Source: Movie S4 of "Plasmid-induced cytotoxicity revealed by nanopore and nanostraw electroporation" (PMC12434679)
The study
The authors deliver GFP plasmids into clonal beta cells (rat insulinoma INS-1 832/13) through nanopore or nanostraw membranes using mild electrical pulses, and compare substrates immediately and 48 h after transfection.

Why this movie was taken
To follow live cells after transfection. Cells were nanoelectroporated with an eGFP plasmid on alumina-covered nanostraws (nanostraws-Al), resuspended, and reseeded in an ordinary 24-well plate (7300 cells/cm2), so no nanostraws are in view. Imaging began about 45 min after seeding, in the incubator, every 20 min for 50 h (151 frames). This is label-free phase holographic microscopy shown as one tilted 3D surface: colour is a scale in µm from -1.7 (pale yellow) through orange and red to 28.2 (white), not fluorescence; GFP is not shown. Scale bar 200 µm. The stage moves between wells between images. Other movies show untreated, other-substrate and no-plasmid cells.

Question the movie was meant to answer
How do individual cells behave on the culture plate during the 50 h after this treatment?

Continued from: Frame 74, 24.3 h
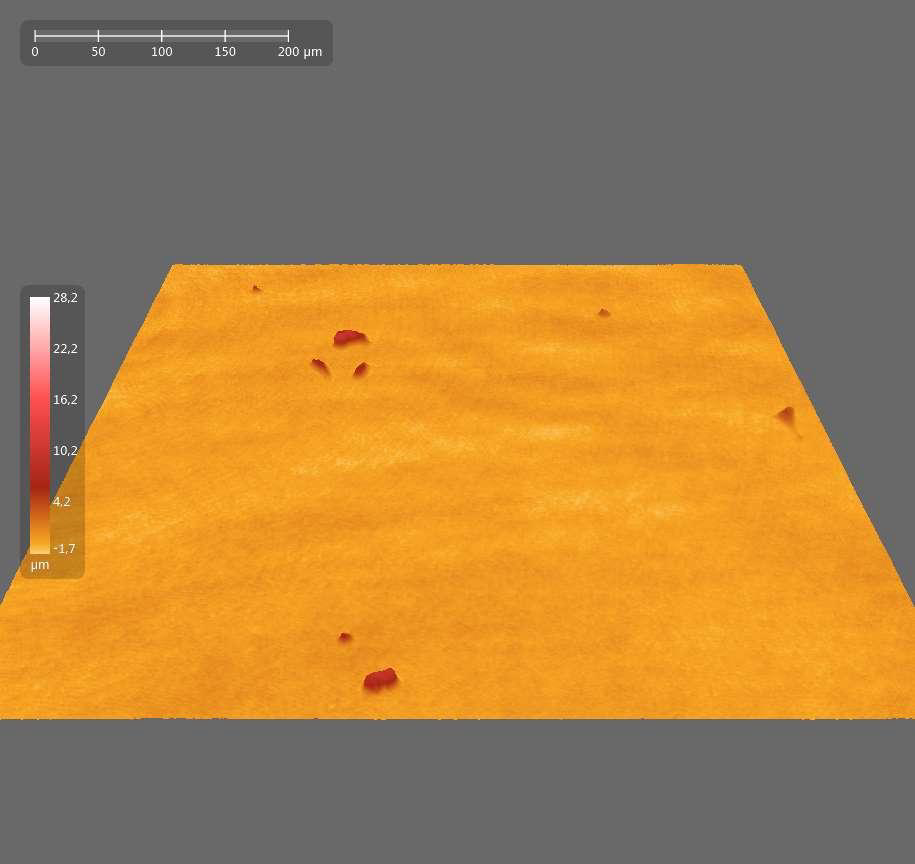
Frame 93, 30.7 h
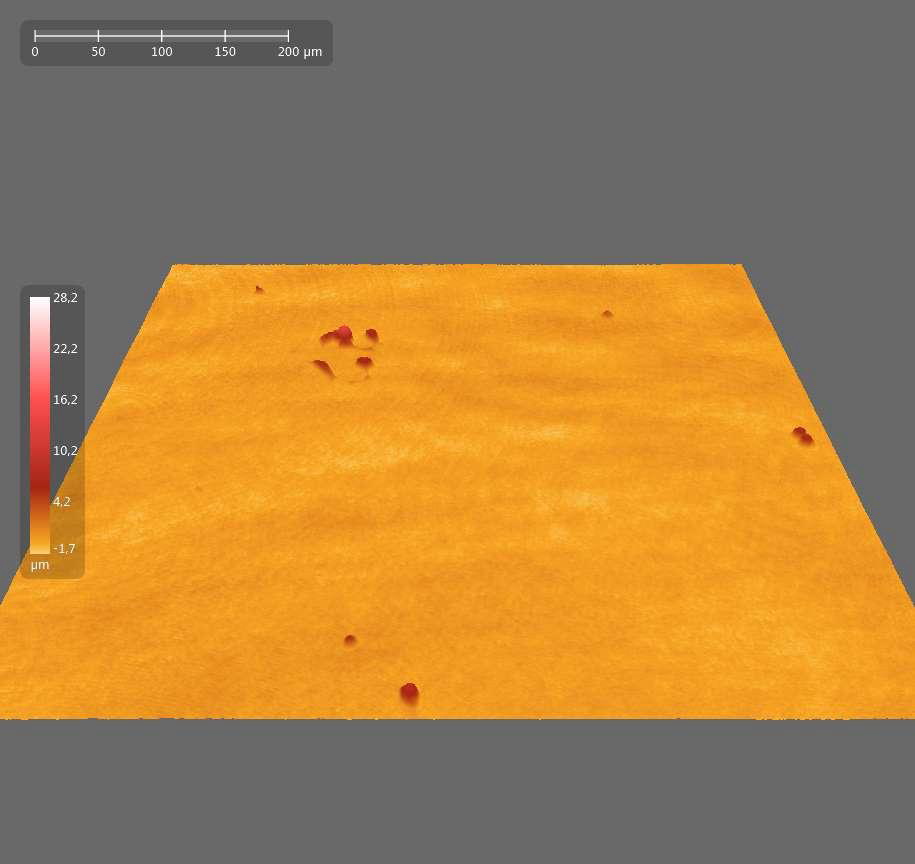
A right-edge cell has almost certainly divided, the clearest division so far. It stays flat and tailed until 29.7 h, is a tall round body in the same place at 30.0 h, and is two similar touching bodies there at 30.3 h, with no gain in total optical volume as one becomes two. That is the course of mitotic rounding and cytokinesis, faster than the frame interval resolves in detail. By 30.7 h the pair has moved together by a few cell diameters, too fast for crawling, so the daughters probably slid or drifted: cells loosen their substrate contacts to divide.

In the far-side group, the rear mound opens from about 25 h into several lobes, supporting stacked or contracted cells. From about 29 h thin, curved rims extend from the separated right lobe and later between the front cells, probably the edges of broad, actin-driven lamellae and the first in this group. One rear cell peaks above 10 µm, perhaps rounding for mitosis or riding on its neighbour.

The near-edge pair pivots, then stretches toward the boundary by 27.3 h; afterward one smaller, rounded cell remains. Its partner probably left the field, so that contact eventually failed. The small singles stay compact and nearly fixed, so their viability is doubtful.

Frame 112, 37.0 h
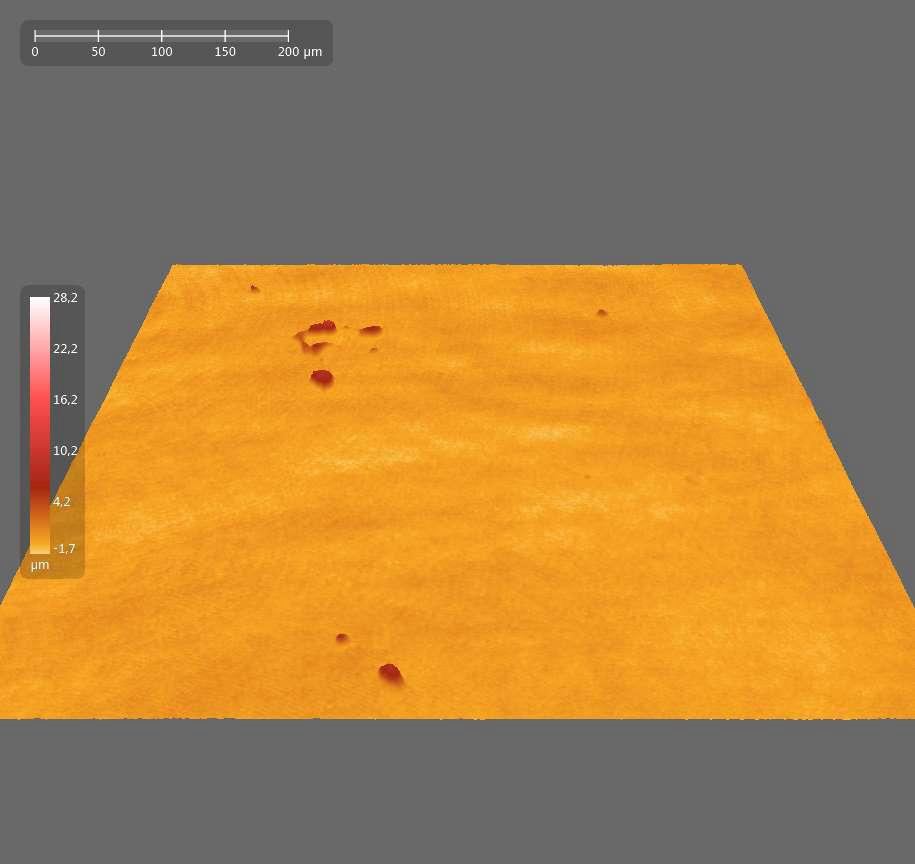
The far-side cells are now reorganising by opening the stack and crawling, with contact apparently still favoured over dispersal. The rear mound stays peaked to about 35 h, then by 36 h opens into low bodies joined by a thin process on the left. Hours of height argue against ordinary mitotic rounding and favour cells stacked or contracted on one another, which gain substrate grip and spread. Of the two front cells, the right one first spreads into a flat fan over 31–34 h while the left one rounds and moves forward; the right cell then gathers itself, approaches over 34–36 h, and they become one compact mound by 37 h. This gradual approach fits crawling, followed by probably cadherin-based adhesion.

The right-edge daughters close into one compact body at 31.0 h and are gone at 31.3 h, so they probably detached before they could spread again; a cell that rounds to divide has little hold on the plastic until its daughters re-anchor. Other newcomers last only a frame or so. The near-edge cell shifts inward and elongates by 36–37 h, suggesting early polarisation, whereas the small singles barely change, so their viability remains doubtful.

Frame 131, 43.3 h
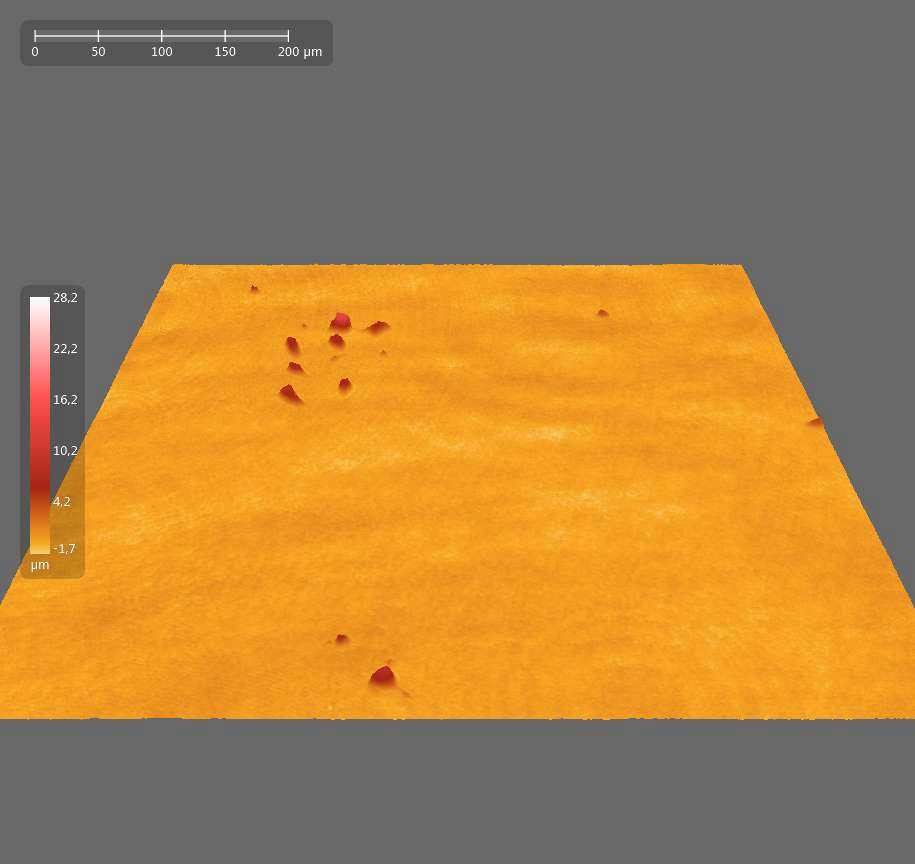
The far-side cells now favour dispersal, so my reading at 37 h that contact wins over spreading no longer holds. The thin link on the left breaks up by 39 h, leaving separate bodies. The front mound stretches into two lobes by 39 h and three bodies by 39.7 h, and these step apart over the next three hours until clear plastic lies between them. This gradual, stepwise movement fits crawling, with actin protrusion and integrin traction overcoming weakened, probably cadherin-based contacts. Two cells formed that mound, so at least one has probably divided inside it: the total optical volume stays nearly level as two bodies become three, two of them are each about half the size of the third, and no newcomer is seen arriving. The mitosis itself was hidden in the mound.

Behind them, the rear mound contracts from a two-lobed bar to a single peak by 42.3 h and exceeds 10 µm by 43.3 h. Mitotic rounding is possible, but this mound has stacked cells before.

The near-edge cell changes shape repeatedly and shifts slightly, leaving a faint trace on its right from 42.3 h, perhaps a retracting tail. The small singles remain static, and a low body enters at the right edge.

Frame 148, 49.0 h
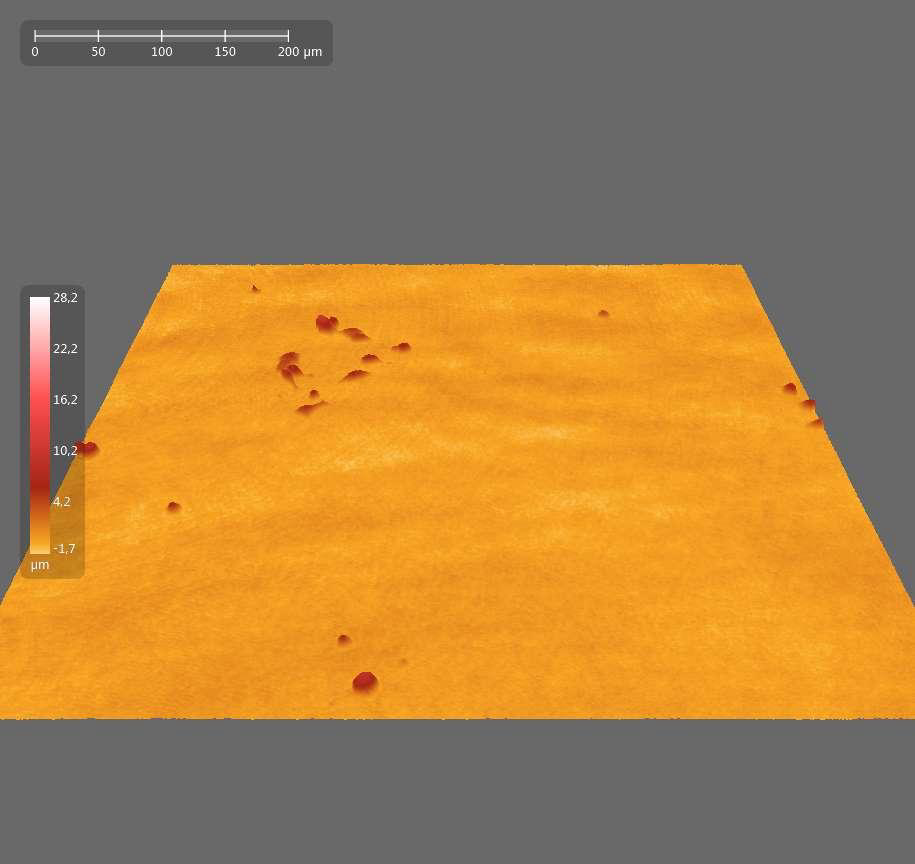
The far-side colony is spreading outward as crawling cells, and its numbers are rising through division. The cell in front of the rear mound is gone from its place at 44.0 h, and a single tall, rounded body of about its size lies to the right; at 44.3 h that body is two equal, touching halves with the same total optical volume. They part steadily through 49 h and flatten. A cell rounding, sliding on its weakened contacts and dividing explains this best, although the jump of about 40 µm leaves its origin slightly uncertain. The front-left cell, about twice the size of its neighbours, is two-lobed by 43.7 h and two separate bodies by 44.7 h; these are about half its volume, fitting recent division, or two cells already overlapping.

The cells now surround a patch of bare plastic. Several are low with tapered ends, so integrin-based traction is probably outpulling cortical tension. Contact is still remade: the upper-left cell rounds and heightens over 47.0–47.7 h, meets its neighbour by 48 h, then both lie stretched out. The rear mound opens and re-peaks at 47 h, favouring stacking or contraction over mitotic rounding.

At the right edge, cells enter gradually, probably crawling. The abrupt arrivals on the left probably drifted in. The near-edge cell shifts slightly, while the small singles stay fixed.

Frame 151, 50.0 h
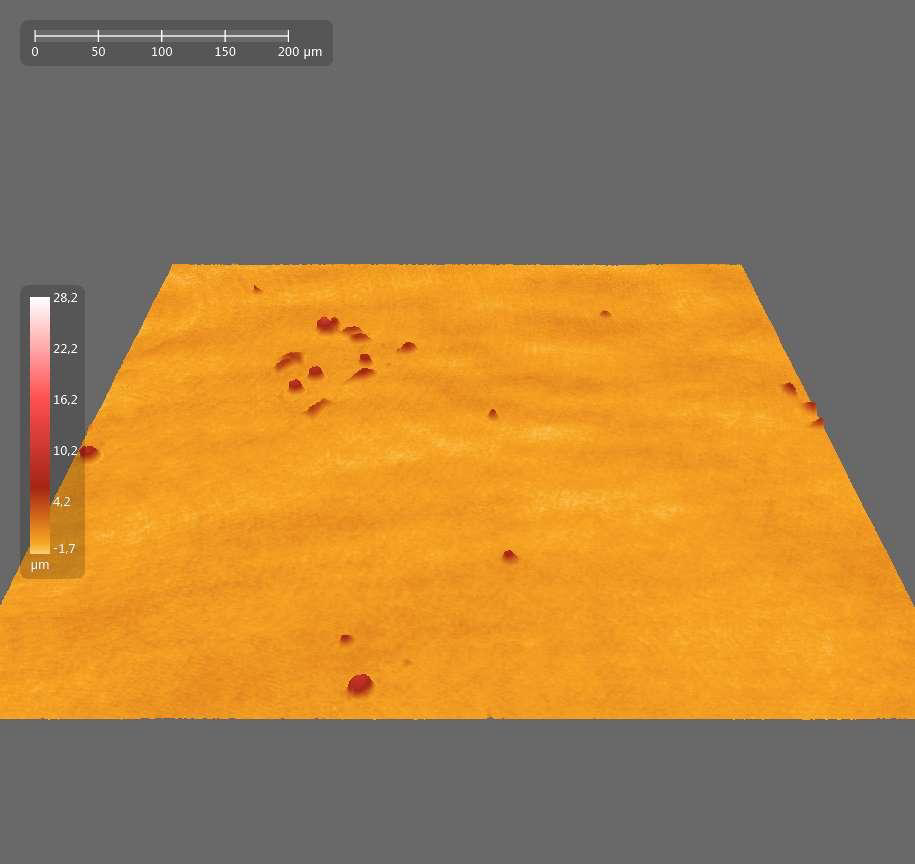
The far-side cells keep loosening their contacts while gripping the plastic. On the left, the tailed cell beside the upper-left cell joins the one below it as a bar by 49.3 h, which then resolves into two compact, similar-sized bodies that draw apart through 50.0 h. Since two cells were already there and no rounding preceded it, this is probably separation, not division. The low cell behind them also resolves into two touching bodies; it had rounded up about two hours before, so a division there is plausible. One right-hand cell compacts while the front cell stretches thin, so contractility and protrusion still alternate.

Two small, compact bodies, one beginning beside the front cell, travel rightward by several cell diameters without flattening. This is much faster than crawling, so they probably drift or roll in a shared flow; the first was probably a passing visitor, not a colony member.

After 50 h, the colony's continued crawling and reshaping show that some treated cells are alive with a working cytoskeleton. The near-edge cell barely shifts, and the fixed singles remain of doubtful viability.

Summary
INS-1 832/13 cells must bind plastic through integrins, spread by actin protrusion against cortical tension, and balance grip on the plastic against cell-cell adhesion. In the first hours most cells stayed compact and many came loose: a trio left together by 1.7 h, a central pair was gone at 8.7 h and a four-cell central group at 13.0 h. Contacts within groups often outlasted substrate grip, so groups pivoted, stacked and reopened. Clear spreading first appeared at the right edge at about 10–18 h, then partly reversed; a flat cell there rounded at 30.0 h, was two at 30.3 h, and both daughters were gone at 31.3 h. The far-side group changed most. It began with a newcomer at 1.3 h, was two cells by 2.0 h, captured a drifting body at 15.7 h and probably more at 20.0 h, extended broad rims by 30.7 h, and from 37 h loosened into crawling, dividing cells. By 50.0 h about ten to twelve low or compact bodies surrounded bare plastic. Elsewhere several small singles stayed fixed, and one lost two-thirds of its optical volume at 20.3 h.

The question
The movie answers this partly. Individual cells followed different courses: many attached reversibly and vanished, a few stayed small and static throughout, and some spread, crawled and divided (right edge at 30.0–30.3 h, far side at 39.7–44.7 h). Some cells in this treated population therefore stayed alive, motile and able to divide. The field as a whole gained little: its total optical volume was about the same at 48 h as at 6 h, because losses offset growth, while it rose roughly 2.4- to 3.6-fold in the single fields of untreated, no-plasmid, nanopores-Al and nanostraws-PC cells. In the untreated and no-plasmid fields spread cells were already evident by about 12 h. The direction agrees with earlier work from the same kind of experiment, which found fewer cells 48 h after nanostraw than nanopore treatment and could not assign this to death or slower division (PMC11247384). One field per condition cannot establish a treatment effect. The movie cannot show which cells express GFP or measure mortality.

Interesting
1. The far-side group grew from one or two bodies to about ten to twelve by two routes. Its optical volume jumped at 15.7 h, when a neighbouring body vanished into it, and at 20.0 h; after 22 h it rose gradually, about 1.7-fold in 28 h, while bodies became smaller and more numerous, as division would give. I am confident of the first capture and fairly confident of later division. A nuclear reporter with faster imaging would trace lineages.

2. Sustained spreading was concentrated in this group, while small isolated cells stayed static. Neighbours may supply survival signals or matrix, or the singles may simply be dying or debris. The second is easier to accept, because an isolated cell in the untreated field did spread by 12 h. Confidence is low. Viability and caspase dyes, plus isolated versus paired plating of sorted live cells, would separate these.

3. The far-side mound stayed tall for hours and repeatedly opened and re-peaked, suggesting that cohesion and actomyosin tension compete with substrate grip. In other beta-cell lines a shift from E- to N-cadherin favours such three-dimensional clusters and weakens attachment to laminin (PMC4707466). I am moderately confident that this was not simply mitosis, but less so of the mechanism. Confocal imaging would reveal stacking; laminin coating, blocking N- or E-cadherin, or ROCK inhibition should shift the balance, in treated and untreated cells.

